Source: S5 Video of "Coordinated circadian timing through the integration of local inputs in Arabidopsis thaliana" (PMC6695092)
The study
The authors image a circadian clock reporter across whole, living Arabidopsis thaliana seedlings for several days, under different light conditions, genotypes and treatments, and compare clock timing between and within organs (cotyledons, hypocotyl, root, root tip).

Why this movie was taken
It belongs to the tests of light as an input to the clock. A seedling carrying GI::LUC (promoter of the core clock gene GIGANTEA driving luciferase; wild-type Col-0 background) was grown for 4 days in 12 h light-12 h dark cycles on medium without sucrose, sprayed with luciferin, then imaged in constant darkness at 22 °C on a vertical plate. One panel, one seedling, cotyledons at the top and root tip at the bottom. Colour shows luminescence, i.e. GI promoter activity, from dark (low) to yellow (high); the colour bar runs from 400 to 1200 (units not printed, probably camera counts). Frames are 90 min apart (20 min exposures), from 24 to 144 h after transfer to darkness; no clock is printed. Scale bar 0.5 mm.

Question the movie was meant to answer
Without light, how does GI promoter activity change over time in the different parts of the seedling, and how does its timing compare between them?

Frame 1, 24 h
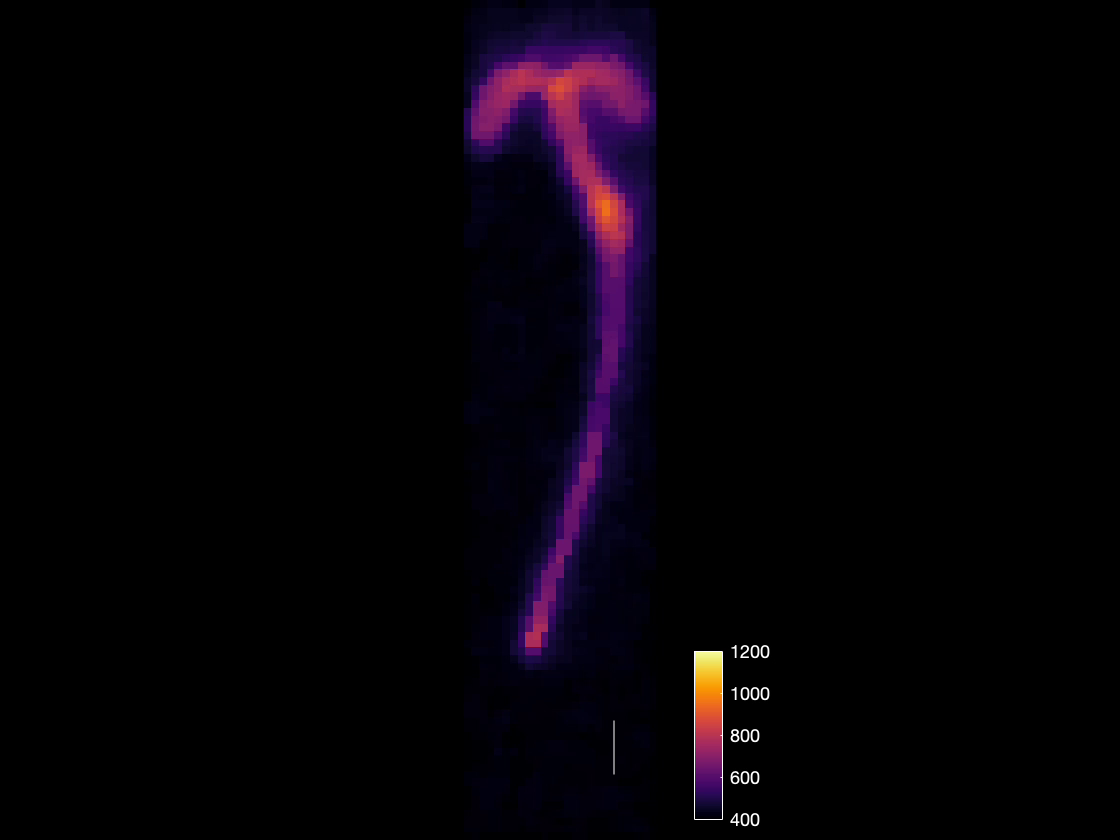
The Arabidopsis seedling carries a circadian clock in nearly every cell: interlocked transcriptional feedback loops, normally reset by light and by sugars from photosynthesis. In light-dark cycles GIGANTEA is transcribed mainly in late day, because the morning factors CCA1 and LHY repress it around dawn and evening complex proteins repress it at night. Here the GI promoter drives luciferase, an enzyme whose activity fades quickly once luciferin is supplied, so luminescence follows recent promoter activity. Darkness on sugar-free medium removes both light and photosynthetic sugar, leaving the organs to their own oscillators, stored reserves and any signals passed between cells.

After 24 h in darkness, the GI promoter is active at a moderate level throughout the seedling. Reporter activity is strongest near what is probably the hypocotyl-root junction, intermediate in the two cotyledons, their junction and the upper hypocotyl, weakest along the upper and middle root, and higher again at the root tip, where small, dense meristem cells are packed. Tissue thickness, luciferin uptake and ATP supply also affect brightness, so these differences do not by themselves rank the clocks. One frame cannot give phase either: whether each organ is rising or falling, and whether the root tip keeps its own time, must come from later frames.

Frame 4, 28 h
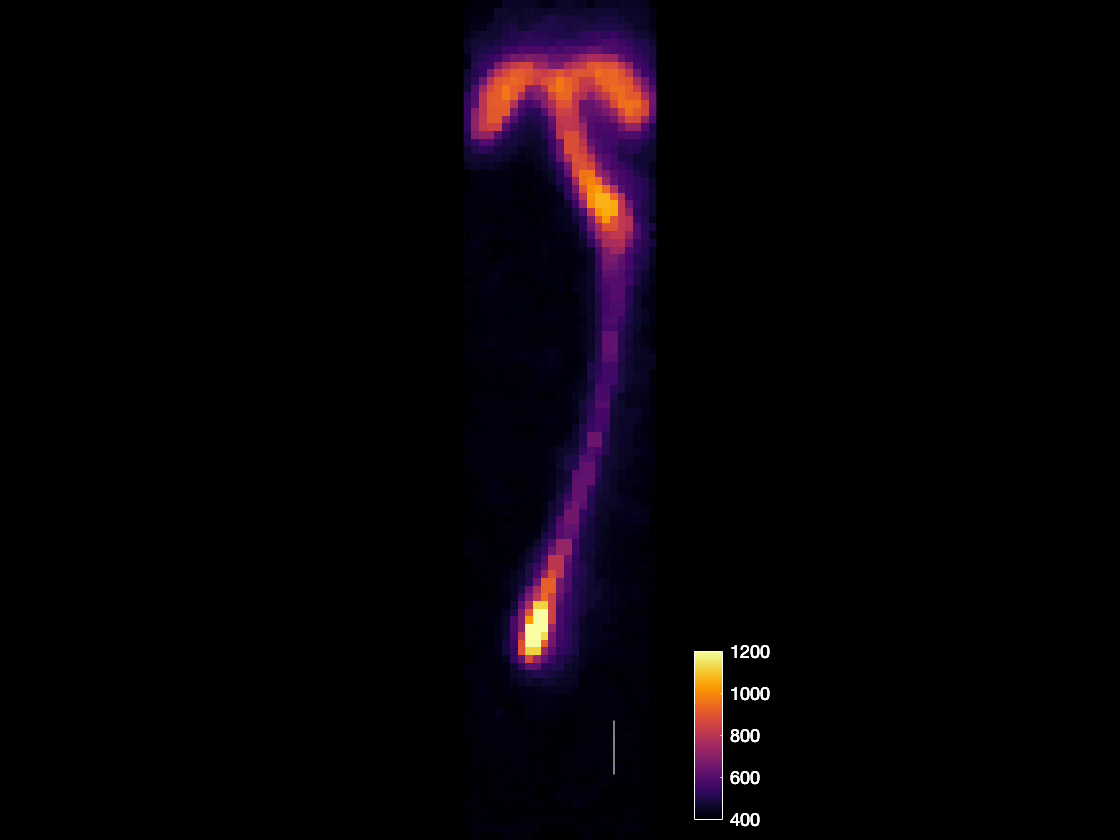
The seedling's cells are switching GI on without any light cue, and the root tip leads. Luminescence there is already climbing by about 26 h and exceeds the top of the scale by 28 h. The cotyledons stay nearly flat until 27 h, then rise sharply, together with the hypocotyl and the probable hypocotyl-root junction. The upper and middle root stay low, while activation spreads a short way up from the tip into younger root tissue.

If darkness began at dawn, this is subjective morning, when CCA1 and LHY normally decline and release the GI promoter; the rise probably reflects that loss of repression, persisting from earlier light-dark cycles. The earlier onset suggests that root tip cells are phase-advanced over the shoot, but a larger-amplitude rise would also become visible sooner, so peak times must decide. A general change in luciferin supply fits poorly with such organ-specific timing. One rise does not yet establish a rhythm.

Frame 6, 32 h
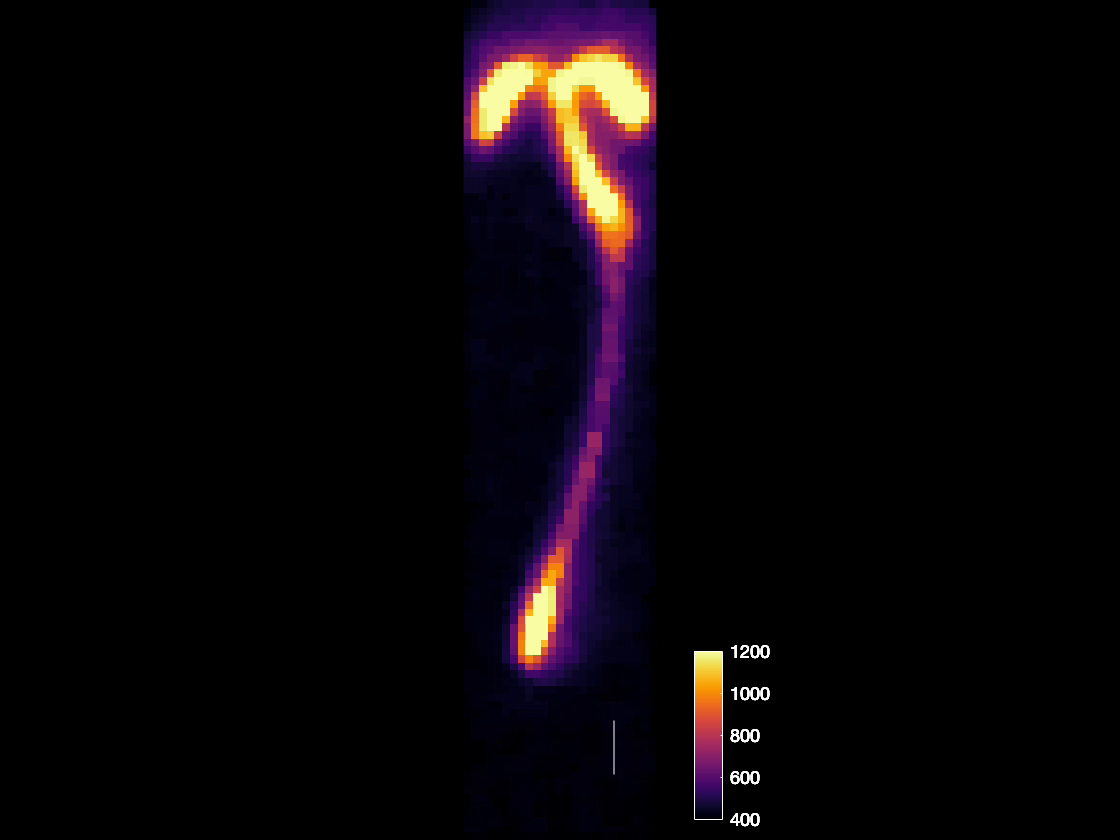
The shoot cells are now in the steep phase of GI activation, so the shoot follows the root tip into the same induction. Between 28 and 32 h both cotyledons climb past the top of the scale, the blades first and their bases later. Near the probable hypocotyl-root junction, expression passes the limit by 30 h, and high activity then extends up the hypocotyl. This order may reflect small phase differences, but regions that began brighter would also cross the limit sooner, so it does not show a signal travelling upward.

In the root, strong reporter activity lengthens shootward from the tip while the tip itself hardly advances, so more young root cells are probably raising GI expression rather than being displaced by growth. Such slow growth fits a sugar-limited meristem. The middle and upper root also brighten, though weakly, so older root cells join the same induction at a much lower level. Because the root tip and shoot are now both off scale, the tip's earlier onset still cannot be converted into an earlier peak.

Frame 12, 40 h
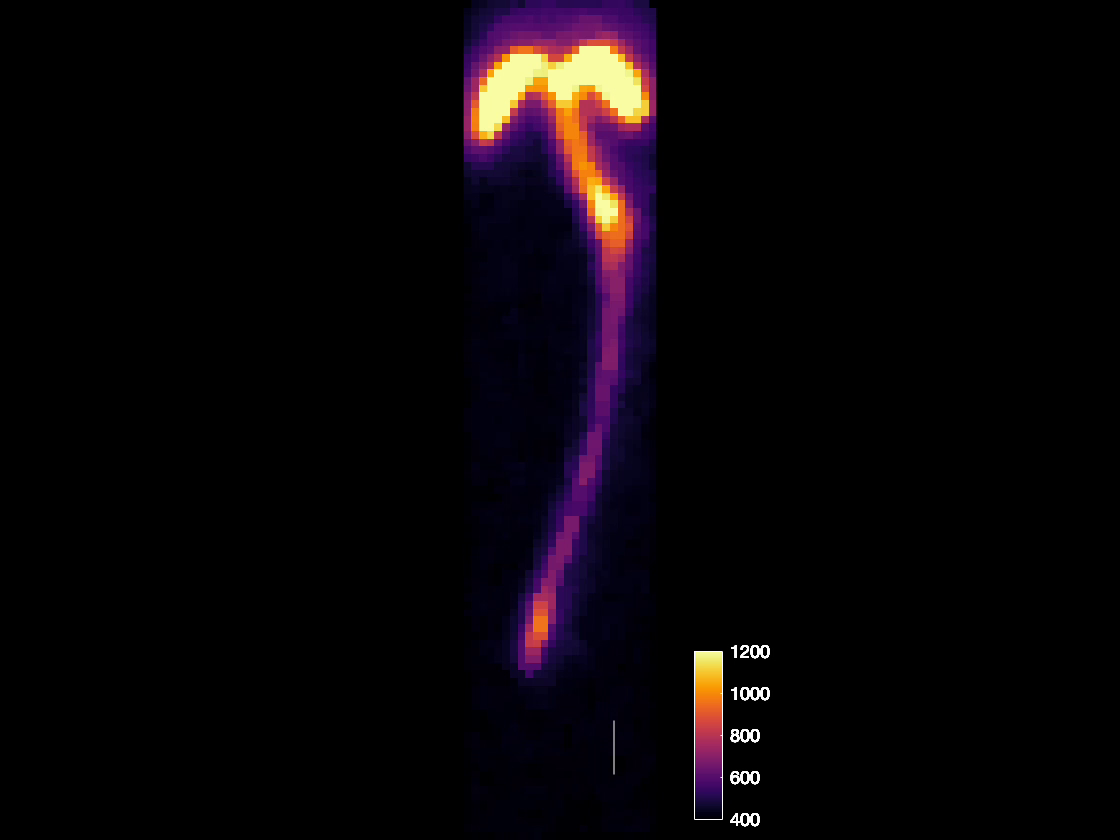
The root tip now turns GI down ahead of the cotyledons, so its early rise becomes evidence of a real phase lead. Its strong activity shrinks from 34 h and falls below the top of the scale by 40 h, while both cotyledons stay above it. A larger amplitude would have made the tip cross the limit earlier going up but later coming down; it crossed earlier both ways, so its peak, though off scale, probably comes first.

The hypocotyl is high until about 36 h, then fades, its base last. In the lower root, activity declines towards the tip, whose most distal cells dim before those just behind them. The upper and middle root, bright enough to follow but never off scale, peak at about 34-38 h, close to the hypocotyl, and are already fading by 40 h. The tip and the rest of the axis are thus drifting through different phases.

Renewed evening repression, probably by the evening complex, together with loss of existing luciferase activity, would produce this fall. Shortage of ATP or luciferin in the tip remains possible until it rises again.

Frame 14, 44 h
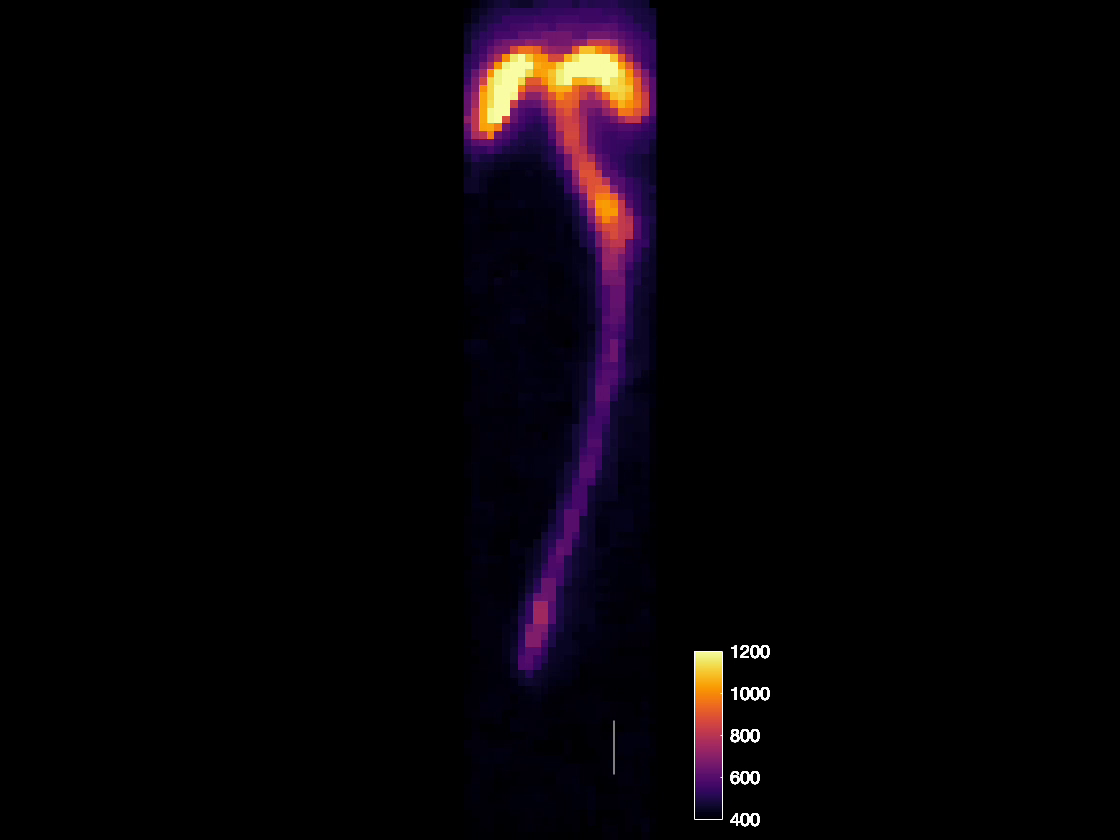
The whole seedling is now in the falling phase of GI expression, with the cotyledons joining last. Cotyledon tips and bases drop below the top of the scale by 44 h while the central blades stay above it; because the brightest tissue would stay clipped longest, this order need not be a phase gradient. The hypocotyl and its probable junction with the root keep fading, and the weakly active upper and middle root dims too.

The root tip loses most of its signal before 42 h and little after, as expected of cells nearing their trough while the cotyledons are still coming down. That supports the tip's phase lead. If darkness began at dawn, this is late subjective night, so evening-complex repression, and later returning CCA1 and LHY, probably hold the promoter down. A fall in every organ could also reflect dwindling luciferin or energy; renewed activation, first in the tip, would argue against that.

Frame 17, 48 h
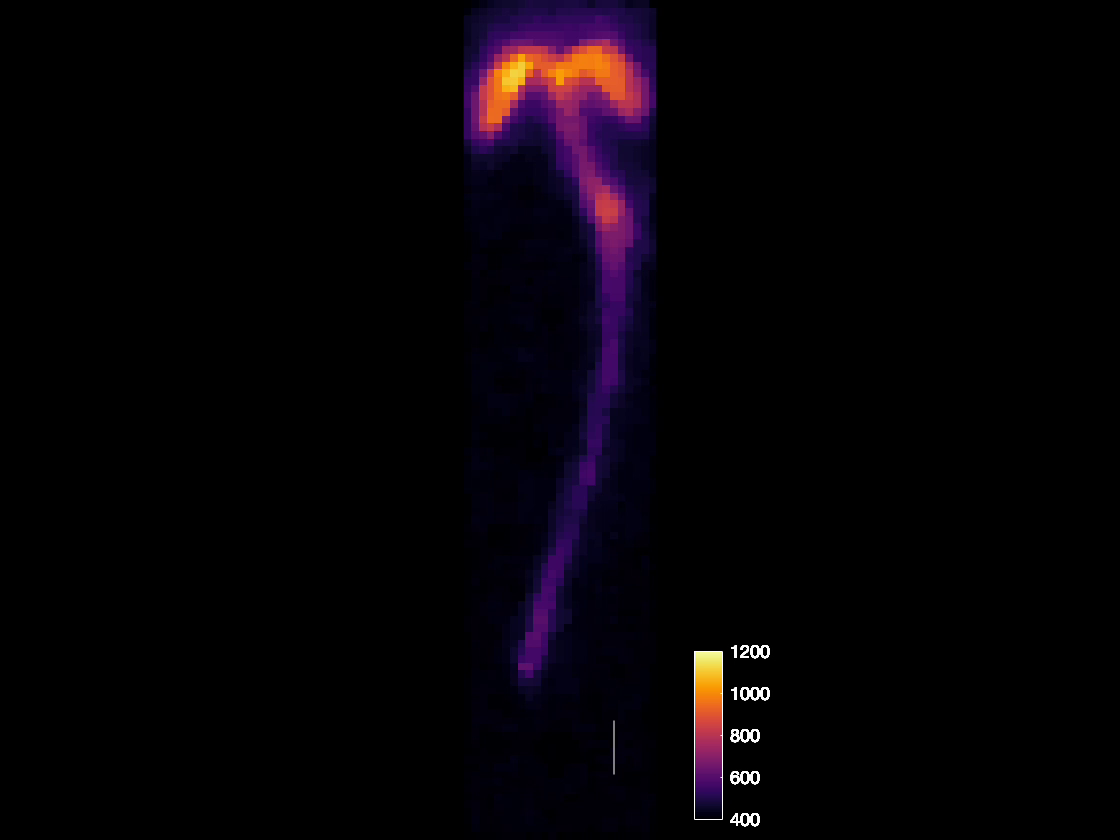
The cotyledons and hypocotyl are still winding down GI expression, while the root is near its trough. Both cotyledons are now almost entirely within the scale, one blade staying slightly more active than the other, and the hypocotyl and its probable junction with the root dim steadily. If darkness began at dawn, this is subjective dawn, when CCA1 and LHY would normally hold the promoter down; transcription is probably low already, with remaining luciferase activity decaying.

The root tip contrasts with the shoot. Young tissue just behind it keeps dimming, but the most distal cells stop falling and look marginally brighter at 48 h, so the tip's strongest activity now lies at its very end. This may be the next activation beginning there, as expected if those cells lead, but the change is close to flicker. Until it grows, a general decline in luciferin or energy is not excluded.

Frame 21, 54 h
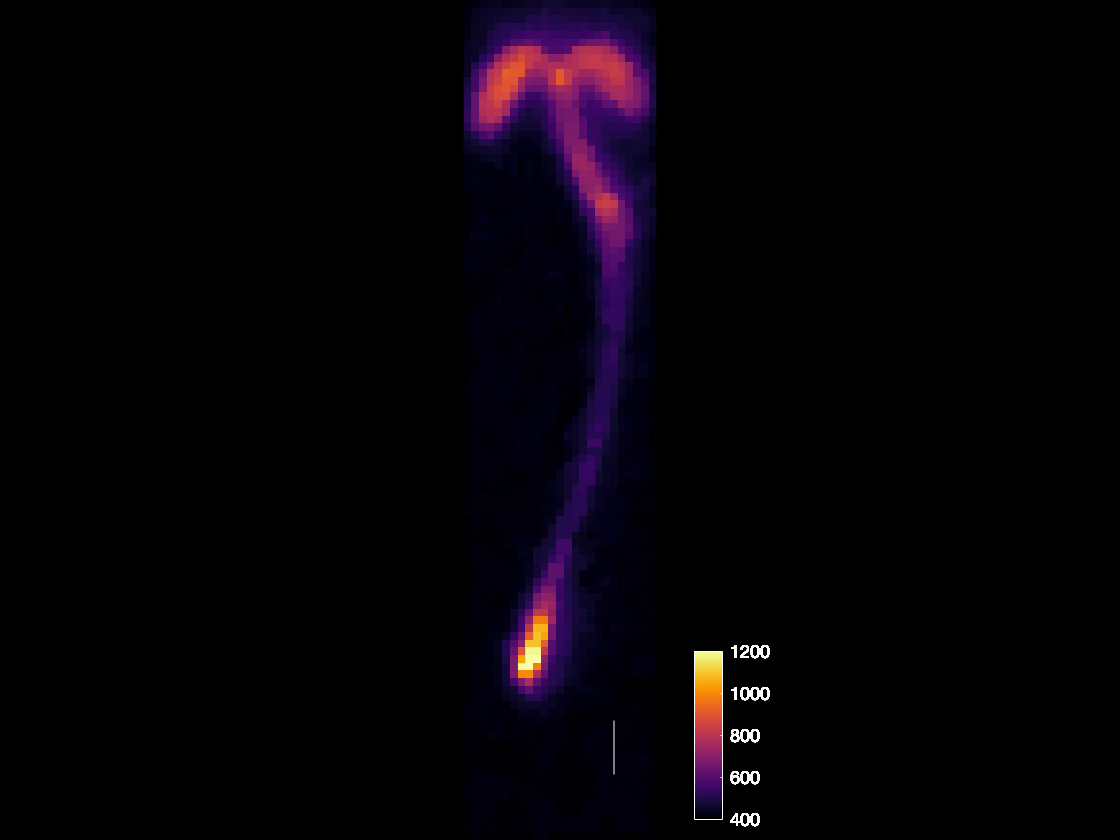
The root tip cells have begun a second cycle of GI activation in darkness, so their clock is running on its own. The faint rise at 48 h was real: reporter activity climbs slowly to 51 h, then steeply, and the tip nears or reaches the top of the scale again by 54 h, roughly a day after its first rise. A general loss of luciferin or energy therefore cannot explain the tip's earlier fall.

The most distal cells lead, and younger tissue behind them follows, while the upper and middle root stay low. This looks like a short shootward gradient of phase or amplitude; it does not establish that a signal is passing between cells.

The cotyledons keep falling until about 52 h, then level off, with a slight upturn there and in the hypocotyl that is still near flicker. The tip's trough, near 48 h, thus precedes theirs by at least about 4 h. Unlike the peaks, these troughs are on scale, so they strengthen the case for a phase lead.

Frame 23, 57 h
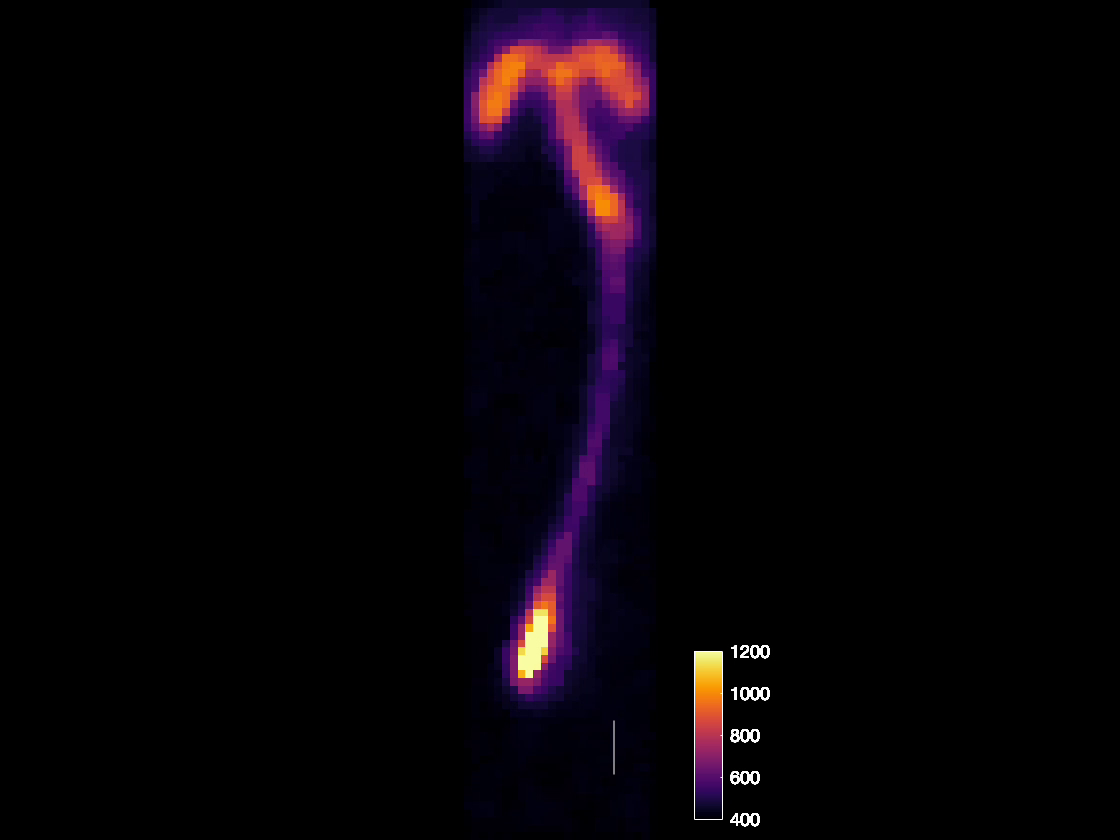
The shoot cells have now entered their own second cycle of GI activation, so both shoot and root tip are rhythmic in darkness. The faint upturn at 54 h was real: reporter activity keeps climbing in both cotyledons, the hypocotyl and its probable junction with the root, with the junction gaining most. A lasting decline in luciferin or energy therefore cannot explain the shoot's earlier fall either. Returning loss of CCA1 and LHY repression is the likely cause. The near-simultaneous rise gives no sign of a wave passing down from the cotyledons.

The root tip is several hours further on: its meristem region is clearly above the scale by 56 h, and high activity lengthens shootward into younger tissue while the tip hardly advances. That again looks like cells behind the tip being activated later or more weakly. The upper and middle root brighten only slightly. The tip's lead thus persists into a second cycle, though whether it is widening awaits the shoot's peak.

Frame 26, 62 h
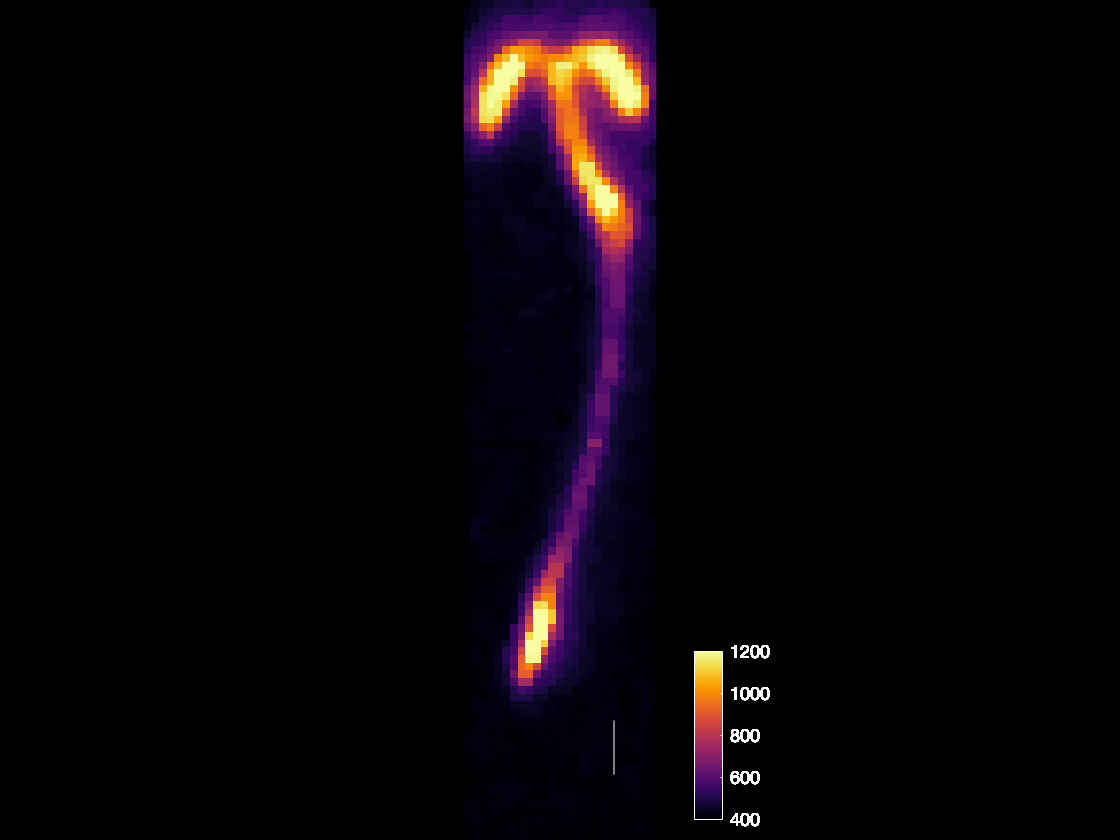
The root tip is passing its second GI peak while the shoot cells are still climbing, so their clocks are in visibly different phases. From 58 h the most distal root cells fall below the top of the scale, while those just behind stay above it and tissue farther shootward brightens slightly. The strongest activity thus shifts shootward although the tip does not retreat. Opposite changes in neighbouring regions mean that the gradient noted earlier is at least partly one of phase, with distal cells leading. Locally offset oscillators or cell-to-cell coupling could both produce it.

Both cotyledon blades climb past the limit by 62 h, as the junction region does from about 60 h, with the hypocotyl strengthening alongside. The upper and middle root rise with the hypocotyl; their gain is small in counts, but their signal above background roughly doubles from its low near 52-54 h, so older root cells are in a second cycle too. If darkness began at dawn, this is already early subjective night, so the shoot's continued rise suggests a slow clock. It crosses the limit about 30 h after its first crossing, against about 27 h for the tip, hinting at a widening lead, though weaker amplitude would also delay crossing.

